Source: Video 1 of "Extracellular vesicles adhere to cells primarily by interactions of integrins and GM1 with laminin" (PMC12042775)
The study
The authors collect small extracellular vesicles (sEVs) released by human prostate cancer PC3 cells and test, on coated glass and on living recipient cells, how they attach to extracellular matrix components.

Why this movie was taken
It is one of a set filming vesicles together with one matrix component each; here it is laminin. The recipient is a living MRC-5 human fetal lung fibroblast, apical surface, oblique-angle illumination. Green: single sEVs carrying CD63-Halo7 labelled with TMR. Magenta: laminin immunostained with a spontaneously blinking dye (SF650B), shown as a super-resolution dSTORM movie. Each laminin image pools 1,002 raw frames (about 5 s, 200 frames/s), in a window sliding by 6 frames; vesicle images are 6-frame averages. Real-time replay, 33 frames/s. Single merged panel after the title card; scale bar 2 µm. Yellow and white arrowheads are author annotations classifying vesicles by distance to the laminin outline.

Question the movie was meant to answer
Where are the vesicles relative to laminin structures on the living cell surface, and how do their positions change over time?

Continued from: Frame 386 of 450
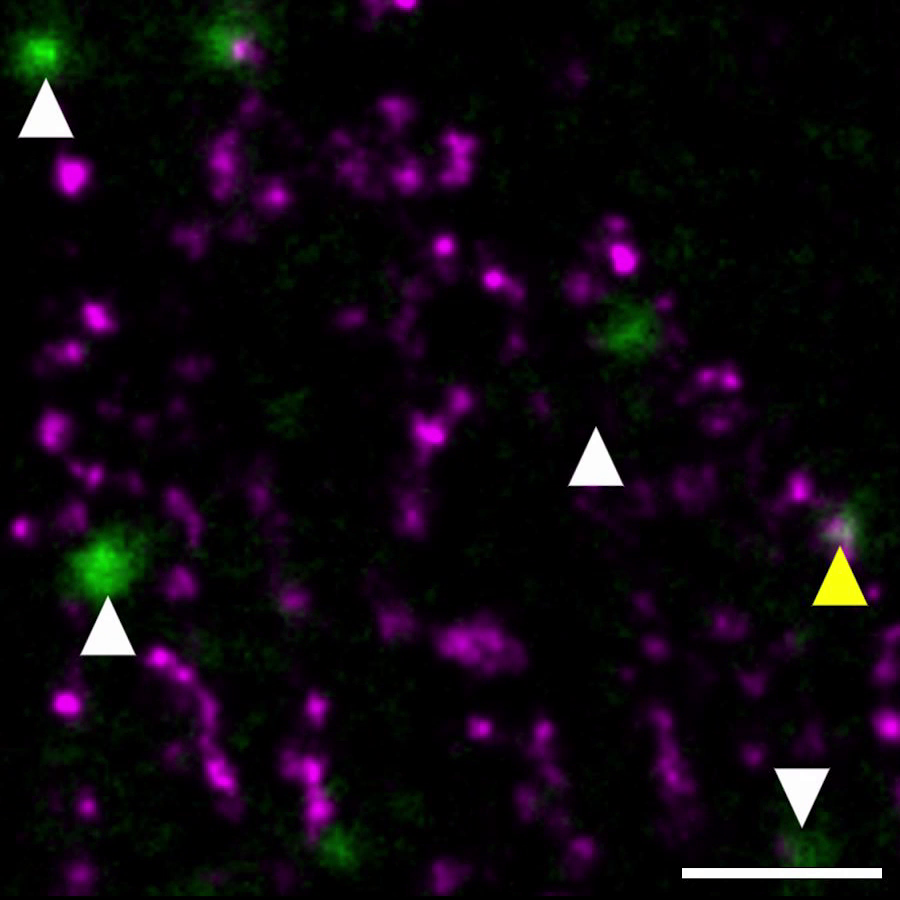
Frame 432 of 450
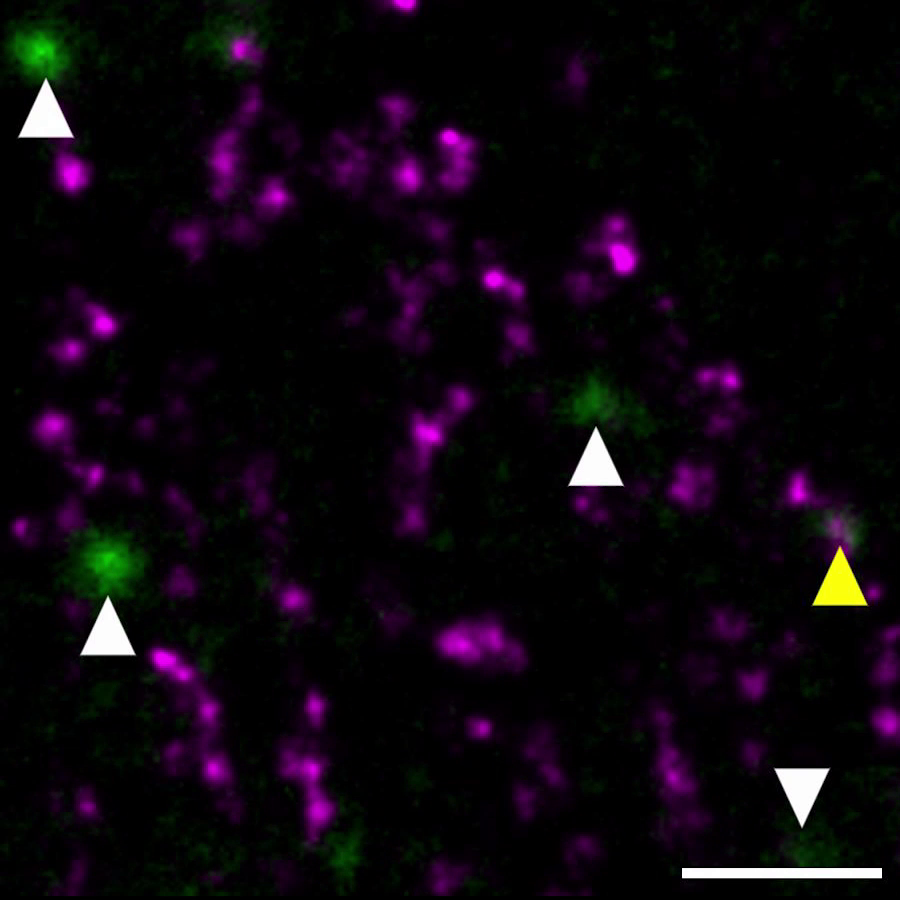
The wandering vesicle swings away from the upper laminin cluster and ends about 0.8 µm from where this interval began, close to where it was first marked. Over 1.4 s it moves sideways, down, back toward the cluster and down again, pausing on no laminin punctum. Returning to the same small area after some 8.5 s strengthens the case for a flexible tether or confined receptor. Its repeated dimming is probably fast motion or height change, on top of bleaching.

The strong laminin punctum below the lower-left vesicle fades over about a second while that vesicle holds. This is the punctum that built up earlier, and it goes about 5 s after it came, the length of the pool. That is what one burst of dye blinks entering and then leaving the pool would produce, so its coming and going says little about laminin being deposited or removed.

The upper-left and lower-left vesicles stay anchored off laminin, the lower-left one dimming partly in a step without moving. The vesicle at the right keeps its punctum. The unmarked vesicle near the upper-left one remains beside its recently detected laminin, dimmer but in place, and the faint vesicle by the lower-left string also keeps its position.

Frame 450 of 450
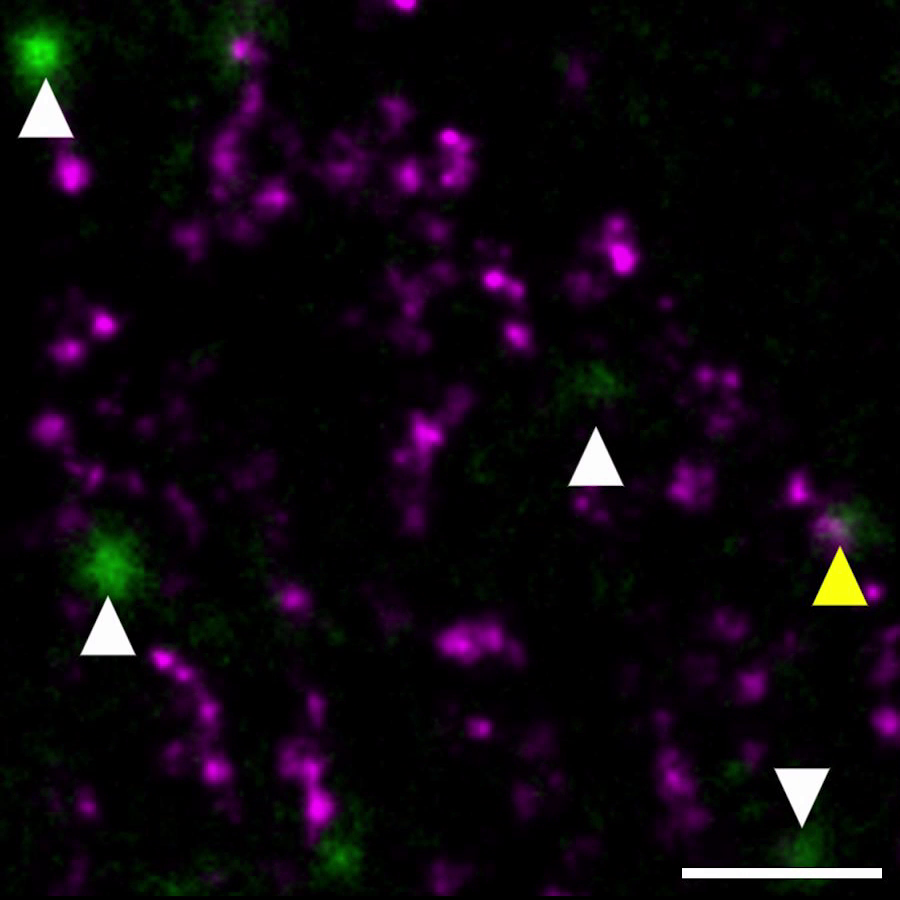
The wandering vesicle makes one more short excursion and stays on its leash: it moves about half a micrometre toward the upper laminin cluster in roughly 0.4 s, then comes partway back, ending about 0.2 µm from where this interval began. Its CD63 signal is weak throughout, so height changes may hide part of the motion. A loose tether or confined receptor remains the best guess.

The upper-left and lower-left vesicles hold without clear laminin contact, and the one at the right stays beside its punctum. The unmarked vesicle near the upper-left one is faint but still in the place it has held since the first view, so it is attached, though laminin need not be its anchor. Another unmarked vesicle persists near the end of a lower laminin string, but not on it.

Over about 9 s, then, vesicles stay on this fibroblast both beside and away from detectable laminin, and the mobile one passes laminin repeatedly without capture. Laminin may hold some, but other matrix components or receptors probably anchor others; testing this needs perturbation or many more vesicles.

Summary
PC3 vesicles held on this fibroblast show two kinds of behaviour: most stay fixed to within a few hundredths of a micrometre, and one roams on a short leash. Laminin forms scattered puncta, strings and patches across the apical surface, and the larger structures persist from about 4.6 s to 13.6 s. At first, three of five marked vesicles overlap or touch laminin; several dimmer, unmarked vesicles are stationary too. The upper-left vesicle loses its detectable partner near 7.4 s and the lower-right one is reclassified at about 9.5 s, yet neither clearly moves. Dye blinking probably explains these changes better than release: across the field, newly gained laminin signal tends to vanish about 5 s later, the length of the pool.

The fifth vesicle is mobile from the first frames and explores an area about 0.8 µm across until the end. Its squared displacement levels off within about half a second. It is beside laminin about as often as random positions in that area would be, although it lingers by a faint string from about 8.3 to 9 s. Near 10 s another vesicle crosses the field and one laminin cluster in about 0.36 s, at the rate of free diffusion, and is not captured. Weak reversible bonds, flexible matrix strands or mobile receptors could hold the leashed vesicle. Several stationary vesicles dim in steps without moving, as bleaching dyes would, so fading does not demonstrate detachment.

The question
Partly answered. Vesicles lie on or beside laminin and also several tenths of a micrometre from it, and most keep their positions for about 9 s. The right-hand vesicle stays beside laminin throughout (frames 213, 264, 386 and 450), while the lower-left one is equally stable without clear contact. The wandering vesicle shifts between laminin structures in the same frames. The upper-left vesicle changes class between frames 213 and 264 because its laminin signal disappears, not because it moves. In the companion fibronectin movie, two vesicles marked as away from fibronectin are similarly still over the first 4.5 s, so stillness alone does not name the anchor. Other work implicates integrins α6β1 and α6β4 in binding of PC3 vesicles to laminin (PMC13276562), but this movie shows proximity and persistence, not binding or laminin preference. Few vesicles, chance overlap (about a fifth of the field lies within 0.1 µm of laminin), incomplete labelling and 5 s pooling limit the answer.

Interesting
1. An unmarked vesicle near the upper left is present from the first view, including frames 213 and 264, before laminin appears beside it between about 9.2 and 10.8 s (seen at frame 386). Laminin detection changed around an existing vesicle. The order is clear and the cause is probably blinking: a punctum below the lower-left vesicle that appeared near 7 s was gone about 5 s later. A non-blinking laminin label could separate blinking from recruitment.

2. One vesicle roams on a leash while others stay fixed. They may differ in integrin content, number of bonds or anchor type. Confinement is fairly certain; the mechanism is a guess. Three-dimensional tracking, with integrin blockade or heparan sulfate removal, would test it.

3. Laminin puncta line up in strings, including one below the lower-left vesicle at frames 386 and 450. Laminin may decorate fibronectin or collagen fibrils that also anchor vesicles outside the laminin outline. The alignment is visible; an underlying fibril is speculative, and antibody crosslinking could contribute. Co-imaging these matrices with directly tagged laminin, then depleting each, would test this.

